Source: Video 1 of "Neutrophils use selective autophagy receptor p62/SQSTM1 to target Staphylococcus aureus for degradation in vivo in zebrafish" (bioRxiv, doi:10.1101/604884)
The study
The authors infect living zebrafish larvae with the bacterium Staphylococcus aureus and follow what happens to bacteria taken up by neutrophils, and what the autophagy proteins Lc3 and p62 do there.

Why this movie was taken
It is part of the live imaging of p62 in infected neutrophils. Tg(lyz:eGFP-p62)i330 larvae express GFP-p62 (green) in neutrophils; it is seen as a diffuse cell signal and can also form small bright puncta. The bacteria carry mCherry (red). About 1500 cfu were injected at 2 days post fertilisation, and the caudal haematopoietic tissue of the anaesthetised larva was imaged by spinning disk confocal at 3 hours post infection. Single merged panel; frames were taken as fast as possible, about every 0.8 s, for up to 3 min. No clock is printed. Scale bar 5.80 µm. A white arrow may mark the site of interest.

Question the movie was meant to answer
Where is GFP-p62 in infected neutrophils relative to the bacteria, and how does this change over the recording?

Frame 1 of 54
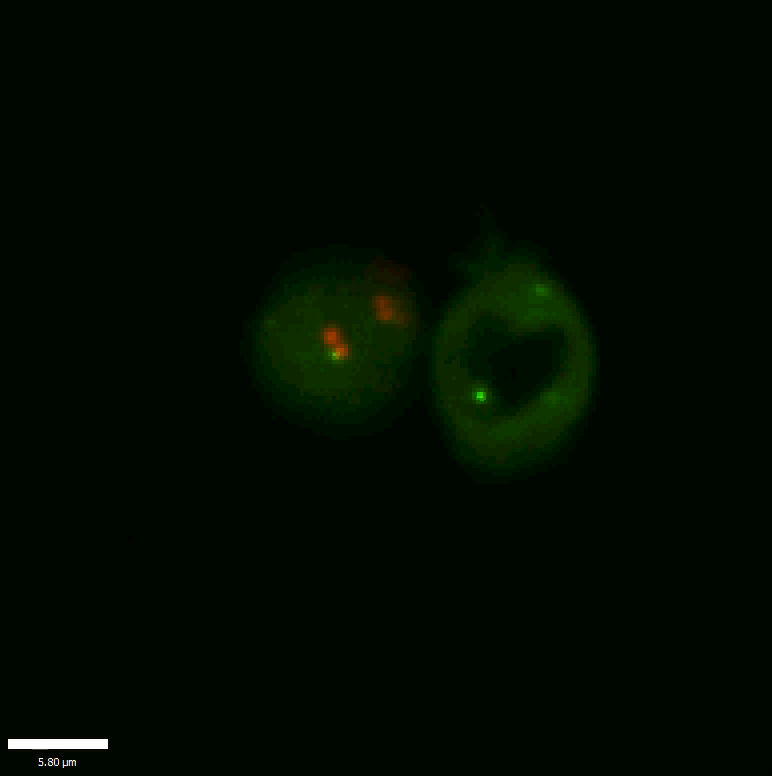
Two neutrophils in the larva's caudal haematopoietic tissue are about three hours into a staphylococcal infection, and the rounded one, about 10 µm across, appears to have bacteria inside it. Its mCherry-labelled bacteria lie in two groups: a pair of spots near the cell centre, each about the size of a single coccus, and a blurrier group toward the neighbouring neutrophil, probably partly out of focus.

Neutrophils normally engulf bacteria into phagosomes and attack them with oxidants and granule enzymes. In other cells, p62 binds ubiquitinated cargo, including bacteria exposed to cytosol by damaged vacuoles, and links it to Lc3 on autophagic membranes. p62 also gathers on protein aggregates, so a punctum alone does not mean that a bacterium has been targeted.

Most GFP-p62 in the infected cell is diffuse, but one small punctum touches the end of the central bacterial pair, while the other group has no clear punctum. The neighbour shows no bacteria in this plane yet holds a brighter punctum beside a large p62-poor space, either its nucleus or a vacuole, so puncta also form away from visible bacteria. The recording can test whether the contact persists as the bacteria move, which would suggest attachment, or is a chance overlap.

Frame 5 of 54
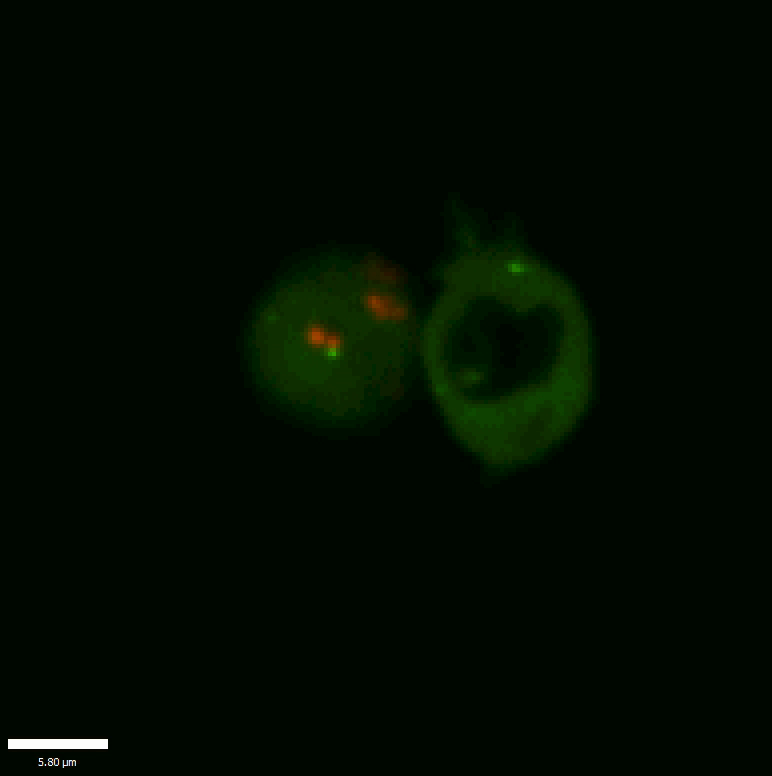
The bacteria in the infected neutrophil are moving, and the small p62 punctum stays near them without being rigidly fixed. Over about 3 s the central pair swings to lie flatter. The punctum, at first touching the end of the pair, drifts to about 1 µm from that bacterium's centre, then closes up and touches the same bacterium again. This return fits a loose tether, or two bodies jostled together by the same cytoplasmic flow, and a few seconds cannot separate these. Some of the gap could also come from motion between exposures of the two markers. The other bacterial group still has no punctum.

The neighbour is actively reshaping: its thin protrusions change, its p62-poor space deforms, and its upper punctum shifts toward the cell edge. Its brightest punctum fades within about 1.6 s, probably because it left the focal plane, since autophagic degradation typically takes minutes.

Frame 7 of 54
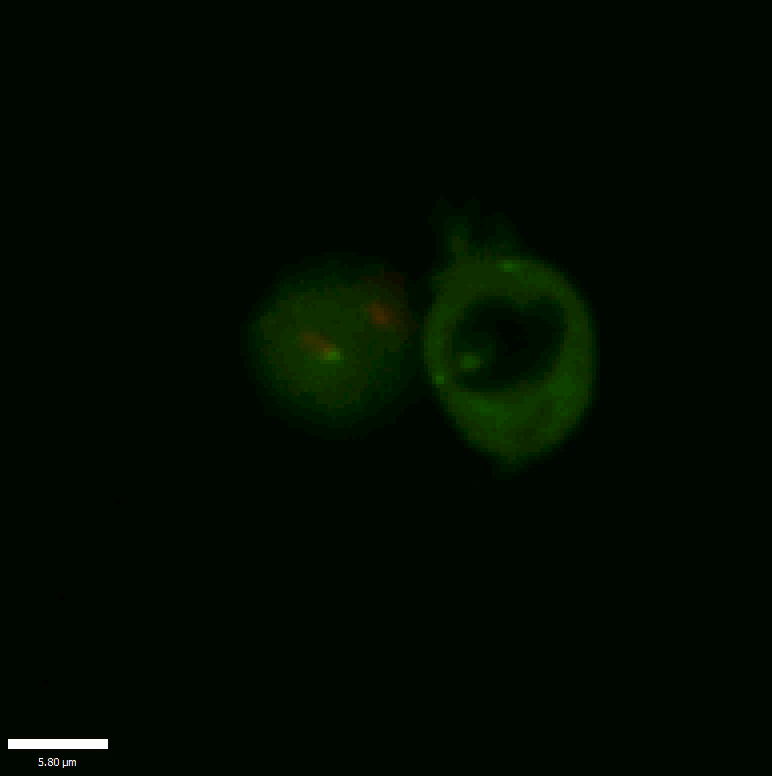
The p62 punctum stays at the same end of the central bacterial pair in the infected neutrophil. It keeps touching the same bacterium for about 0.8 s, then both blur and dim together in the next frame, with the punctum now overlapping the end of the pair. Because they fade together, they probably lie at a similar depth, which slightly strengthens the case for association, although shared cytoplasmic motion still fits.

The sudden loss of mCherry signal is not evidence of killing: both bacterial groups dim within about 0.8 s, as expected if the cell or tissue moved out of focus. Digestion of bacteria normally takes far longer.

In the neighbour, a p62-positive body inside the p62-poor space fades, then returns brighter and nearly 1 µm away. This mobility leans toward a fluid-filled vacuole rather than a nucleus, but a cytoplasmic fold crossing the focal plane could look the same. No bacteria are visible with it.

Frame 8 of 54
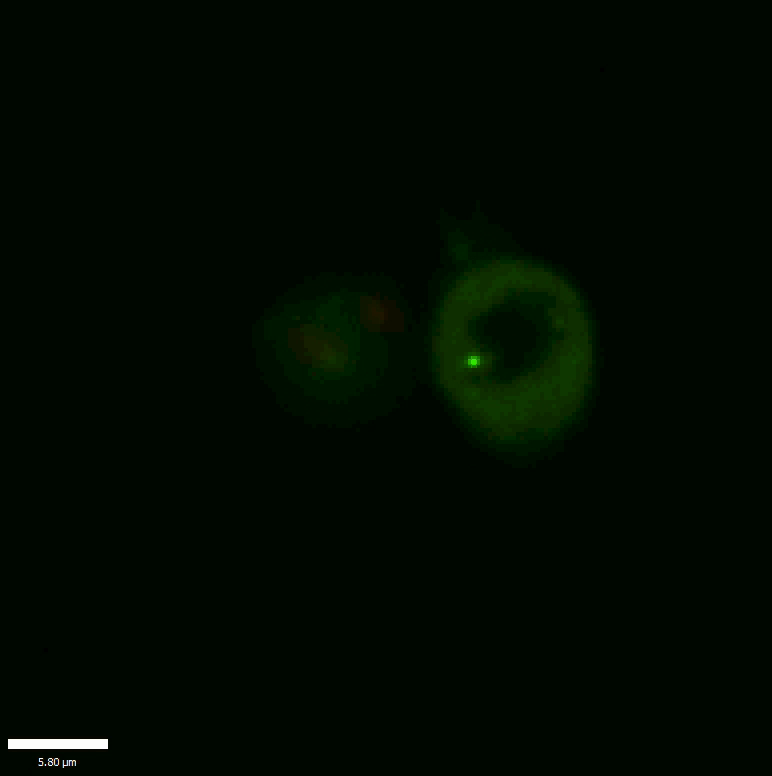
The focal plane has moved to a different level of both neutrophils, so this 0.8 s step says more about depth than about p62 turnover. In the infected cell, diffuse p62, both bacterial groups and the punctum all fade and blur together, which argues against sudden p62 dispersal or bacterial killing. A faint p62 haze remains at the same end of the central pair, so the association is neither broken nor strengthened.

In the neighbour, a compact, very bright p62 punctum sharpens within about 0.3 µm of the earlier dim body, while its two edge puncta vanish. It is too fast for new p62 assembly on this scale; an existing aggregate probably came into focus, perhaps the bright one lost earlier. It now sits at the cytoplasmic margin of the narrowed p62-poor space, which weakens my earlier lean toward a vacuole: a cytoplasmic fold against a lobed nucleus fits equally well. No mCherry accompanies it, so this strong p62 accumulation has no visible bacterial cargo.

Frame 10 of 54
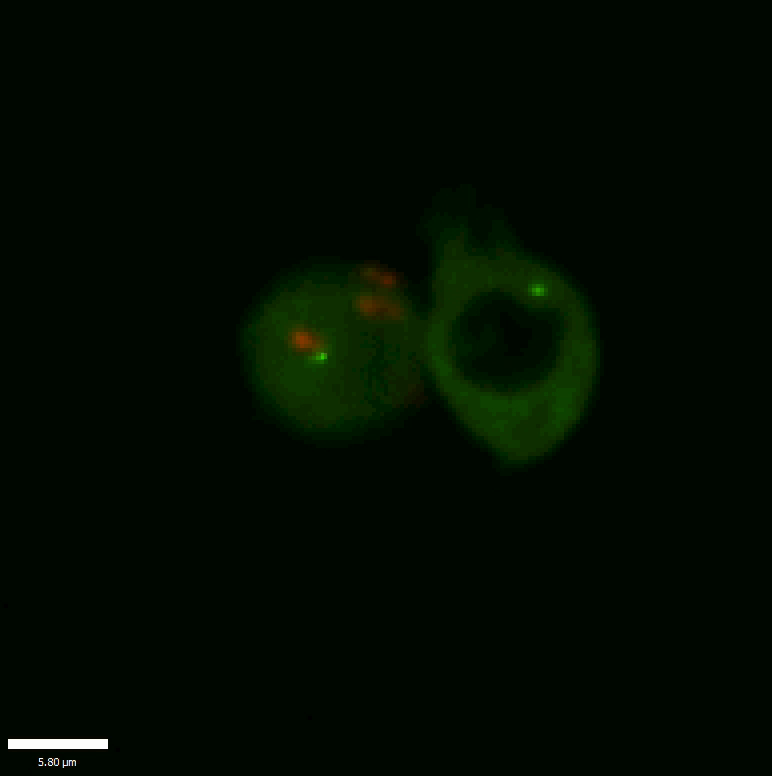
Both neutrophils return to a level close to the earlier one, and the infected cell's p62 punctum is again at the same end of the central bacterial pair, touching its dimmer member. Surviving this excursion makes a chance overlap less likely, though a shared local environment could still hold them together. Bacteria sharpen about 0.8 s before the punctum and diffuse p62 recover, so the markers were probably exposed at slightly different moments or lie at slightly different depths; submicrometre gaps between them remain uncertain.

The level is not identical. The infected cell's section is slightly larger, a faint p62-poor area, probably nucleus, appears inside it, and it now touches or overlaps the neighbour, where a gap was clear at first. The group toward the neighbour resolves into two clusters without clear p62 puncta. The outer one lies at the cell margin, so it could be in a peripheral phagosome or still outside.

In the neighbour, the compact punctum disappears as another sharpens across the p62-poor space, over 5 µm away: almost certainly separate p62 bodies at different depths, still without visible bacteria.

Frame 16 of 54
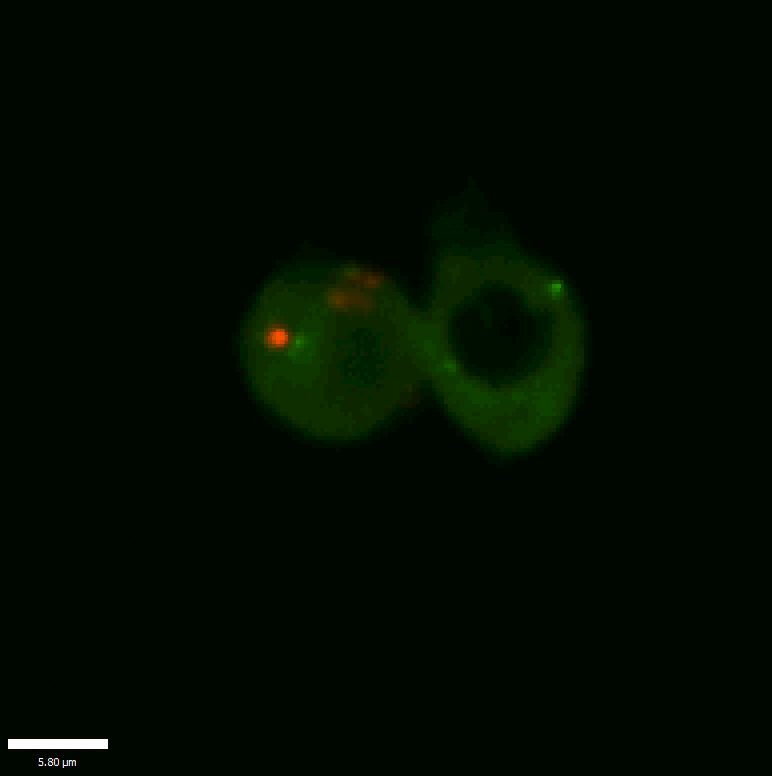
The infected neutrophil's contents are shifting together, and the p62 punctum travels with its bacteria. Over about 5 s the central bacteria and punctum each move roughly 1.5 µm while the cell's outline shifts by 0.5 µm or less, and their centres remain 1.2–1.6 µm apart. This favours a link, but the nearer outer cluster shifts the same way by about as much, the outermost by nearly 1 µm, and the p62-poor central region, probably nucleus, by somewhat less, so cytoplasmic flow or cell rotation could carry everything.

The central pair becomes one bright, round spot as the punctum dims. The pair has probably tilted end-on or come into focus, since growth or killing would take much longer.

A faint p62 spot now overlaps one end of the outer cluster over several frames. It makes an intracellular location more likely.

In the neighbour, the bright punctum moves nearly 2 µm to the cell edge within about 0.8 s, unless a second body came into focus there, then slides about 1 µm along that edge. A fainter one persists on the side facing the infected cell, still without visible bacteria.

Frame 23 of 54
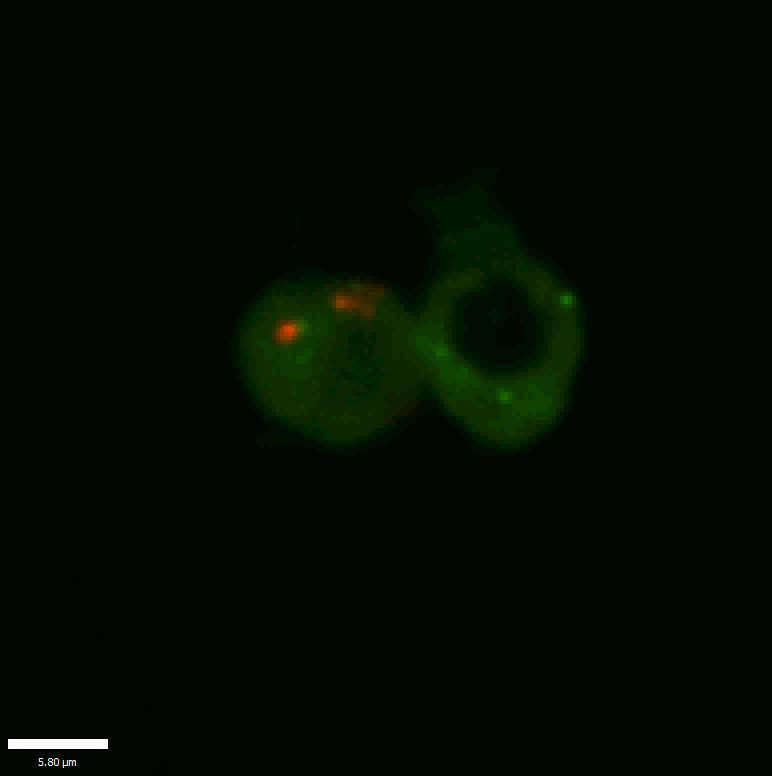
The p62 punctum in the infected neutrophil now looks more like something attached to the central bacteria than a passenger in shared flow. Within about 0.8 s it closes from 1.2 to about 0.7 µm, centre to centre, and then stays within 1 µm of them for about 5 s. The bacterial spot stretches back into a short pair, supporting the earlier idea that it had been seen end-on. As the pair's axis tilts, the punctum swings with it, staying at the same end. The p62-poor central region barely moves, so whole-cell rotation is unlikely; local flow or a shared, flexible phagosome membrane remains possible. The punctum neither spreads around the bacteria nor clearly grows, and its late dimming could be defocus. The outer clusters shift closer together, with only an uncertain p62 haze.

The neighbour broadens its thin protrusion, whose tip advances by about 1 µm, and a further p62 punctum appears in its thicker cytoplasm within about 1.6 s, probably entering focus, again without visible bacteria.

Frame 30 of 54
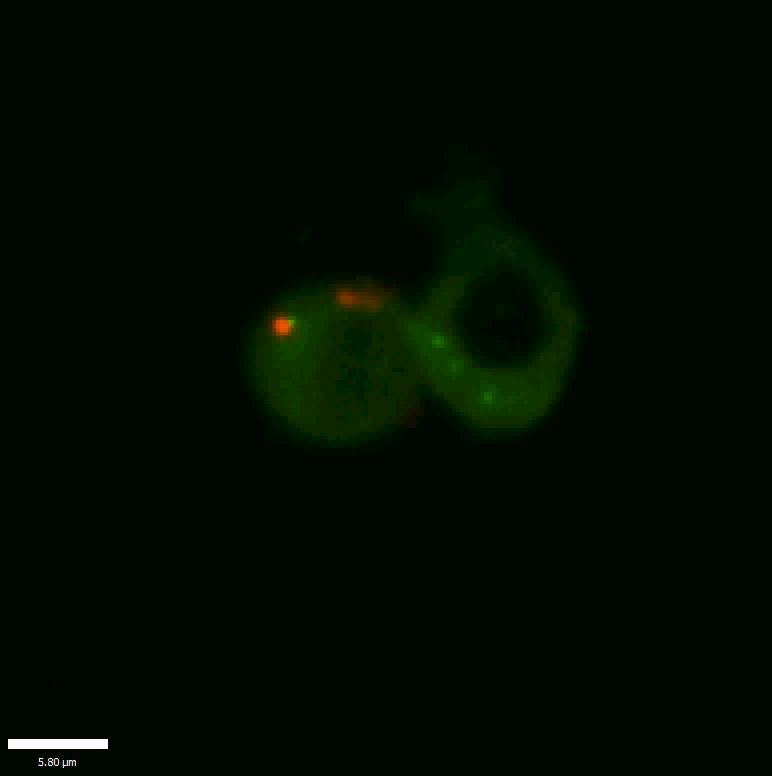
The p62 punctum separates slightly from its bacteria, then closes in again, so the link behaves like a flexible tether or a shared, deformable compartment rather than a rigid coat. Its centre lies about 1.1 µm from the bacterial centre early on, then about 0.5 µm after some 4 s, as it swings partway around the same side. The bacterial pair becomes round again, probably by tilting end-on, so part of the closing could be the pair and punctum rotating in depth. p62 still does not encircle the bacteria. The cell's nearby edge draws inward by roughly 0.5 µm while the pair drifts slightly toward it, so the pair I called central now lies within about 1–1.5 µm of the edge, about half its earlier distance. The outer clusters gain no clear punctum.

The neighbour appears to shift toward its protrusion: its rear margin retracts by nearly 1 µm while the faint protrusion reaches only slightly farther. Its edge punctum fades, another brightens on the side facing the infected cell, and the lower one dims and returns within seconds, which suggests movement through focus rather than p62 turnover. None has visible bacteria.

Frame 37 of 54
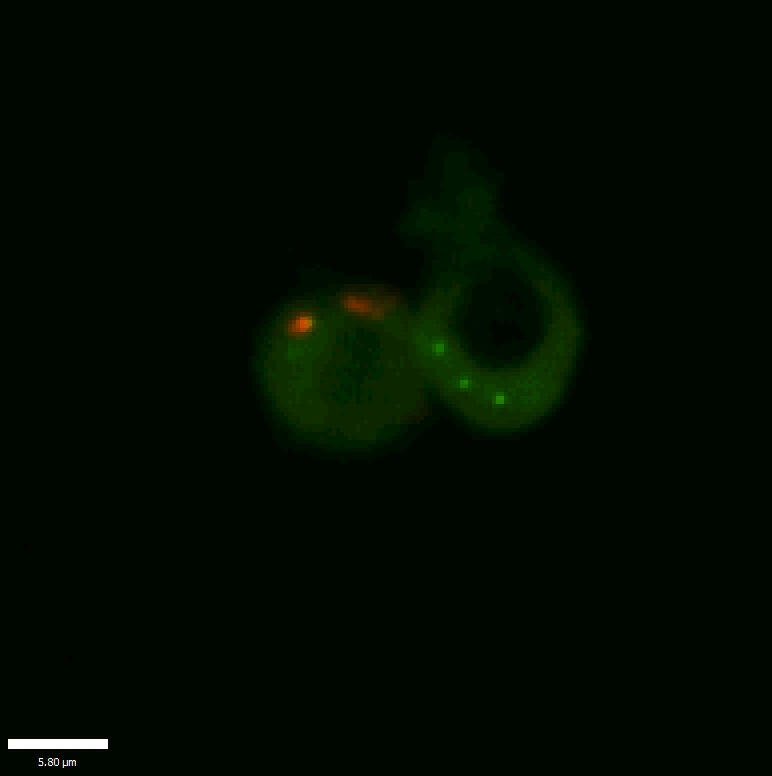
The p62 punctum stays with the same bacteria for the whole 5–6 s as the bacteria move, which further favours a physical link over shared flow. The bacterial pair and punctum both move about 1 µm toward the outer clusters, while those clusters and the cell's nearest edge shift only about half as far. The round bacterial spot stretches into a tilted pair, then shortens again with its brighter end overlapping the punctum, as expected if the pair is rotating in depth. The punctum alternates between touching and overlapping that end, but p62 never spreads around the bacteria. It could be an aggregate or patch on the phagosome membrane; the movie cannot show which. The outer clusters still have no clear punctum.

The neighbour now shows three sharp p62 puncta along its thicker cytoplasm, none with visible bacteria. The middle one sharpens and the lower one dims and returns within seconds, probably by moving through focus, so most distinct puncta in view are not on bacteria.

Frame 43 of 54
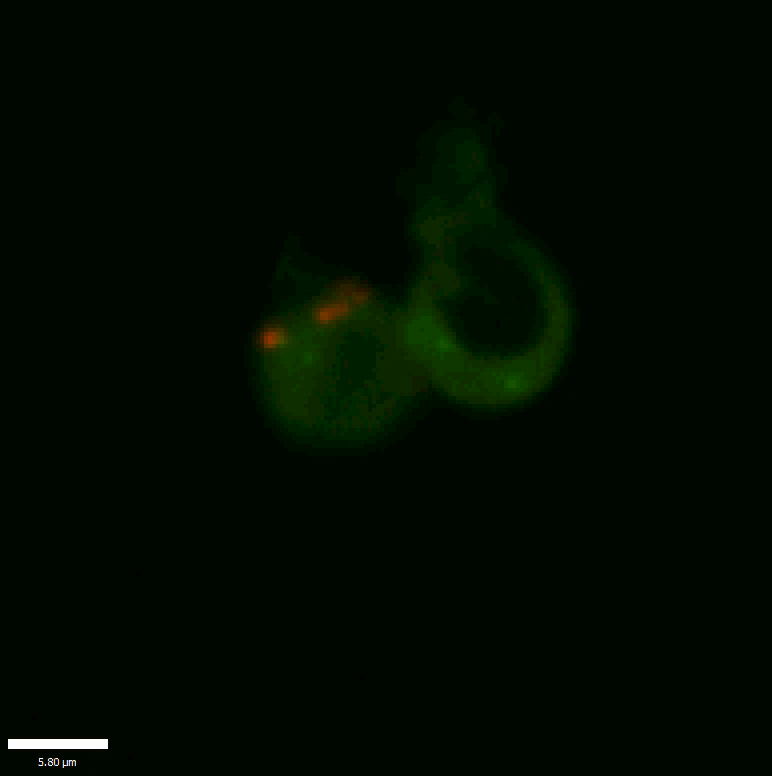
The infected neutrophil carries both bacterial groups along its edge together, and the p62 punctum stays with its bacteria. Over about 5 s both groups move nearly 2 µm away from the neighbour, keeping their spacing, while the p62-poor centre and the cell's far margin hardly move. This looks like local flow of the peripheral cytoplasm, so shared transport must again explain part of the joint motion. However, a fainter p62 patch under 2 µm away does not follow and ends farther from the bacteria, which favours a physical link for the touching punctum. The punctum swings to the trailing side, then fades with the bacteria; when the bacteria brighten again, only a weak p62 fringe remains there, with no coat. Defocus is likelier than p62 loss.

The infected cell also extends a faint thin protrusion beside the bacteria. The neighbour's rear margin retracts over 1 µm toward its own protrusion, and its three bacteria-free puncta fade one after another, probably leaving focus as the cell moves.

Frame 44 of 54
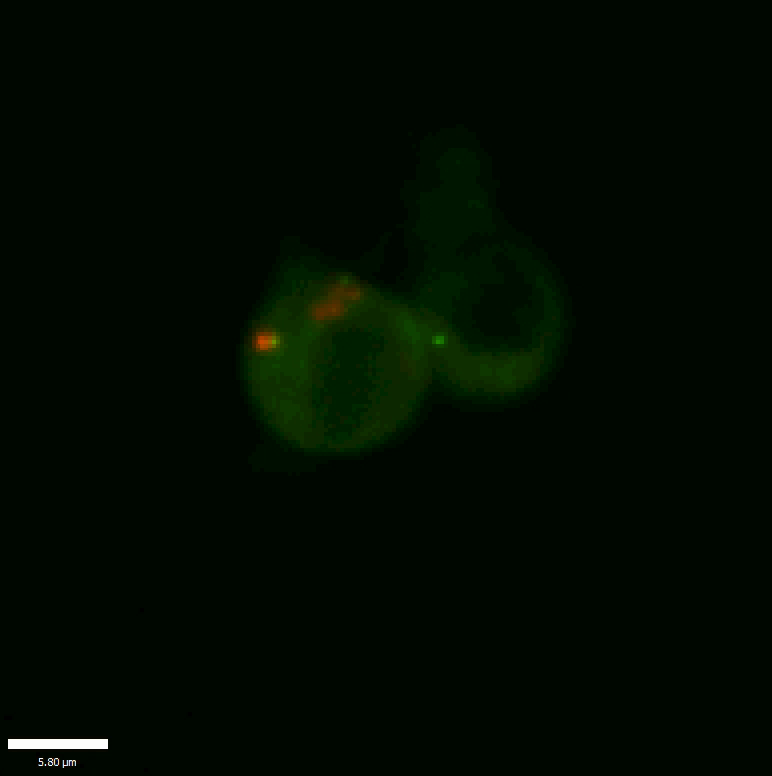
The p62 punctum is still on its bacteria: within about 0.8 s the weak fringe sharpens into a compact spot, on the same interior-facing side and about 0.5 µm from the bacterial centre. The bacteria also brighten, and the infected cell's outline widens by about 0.7 µm on its free sides while its diffuse p62 level hardly changes. So the optical section has probably moved to a different depth, nearer the bacteria. This supports defocus over p62 loss, and p62 still forms a one-sided spot rather than a coat. The separate faint patch deeper in the cytoplasm disappears as this happens. It probably left focus, though a fast 2 µm move to the bacteria cannot be excluded.

A faint p62 spot also borders the outer clusters at the cell margin, as it did briefly before, but one frame cannot establish association.

The neighbour's diffuse p62 dims and its lower punctum vanishes, while a very bright punctum sharpens beside the infected cell, within about 0.5 µm of the earlier dim one. It is probably that same body in focus, still without visible bacteria, although at this cell contact its owner is uncertain.

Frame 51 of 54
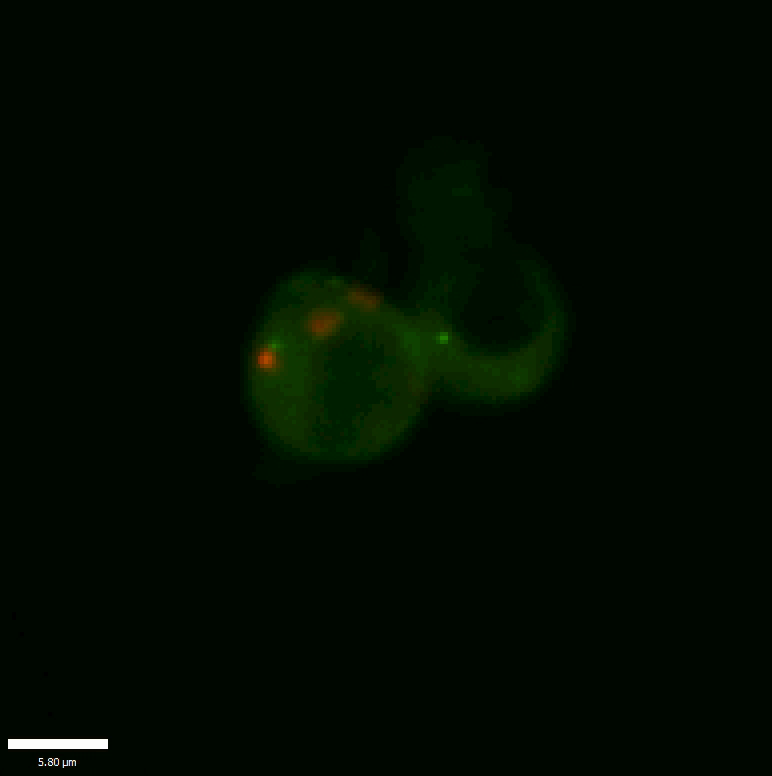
The infected neutrophil's p62 punctum stays near its bacteria but loosens: it follows them for about 4 s, mostly overlapping them, then swings from their interior-facing side to their trailing side. The bacteria slide about 1 µm back along the cell edge, and the centres end about 0.9 µm apart. A flexible tether, or a body moving over a shared phagosome, still fits; a fixed p62 coat does not. The gap has closed after similar separations before.

The outer bacterial clusters move apart, from roughly 1.5 to 2.7 µm. The nearer one keeps its distance of about 4 µm from the moving bacteria while the outermost shifts the other way, so the two are probably separate compartments. The faint p62 spot bordering the outermost cluster stays nearly still and fades as that cluster moves away, so their earlier contact was probably chance overlap.

The infected cell's pointed margin rounds up, probably as it withdraws the thin protrusion. The bright punctum at the contact with the neighbour holds its place throughout, without visible bacteria, so p62 bodies can persist for seconds without visible bacterial cargo.

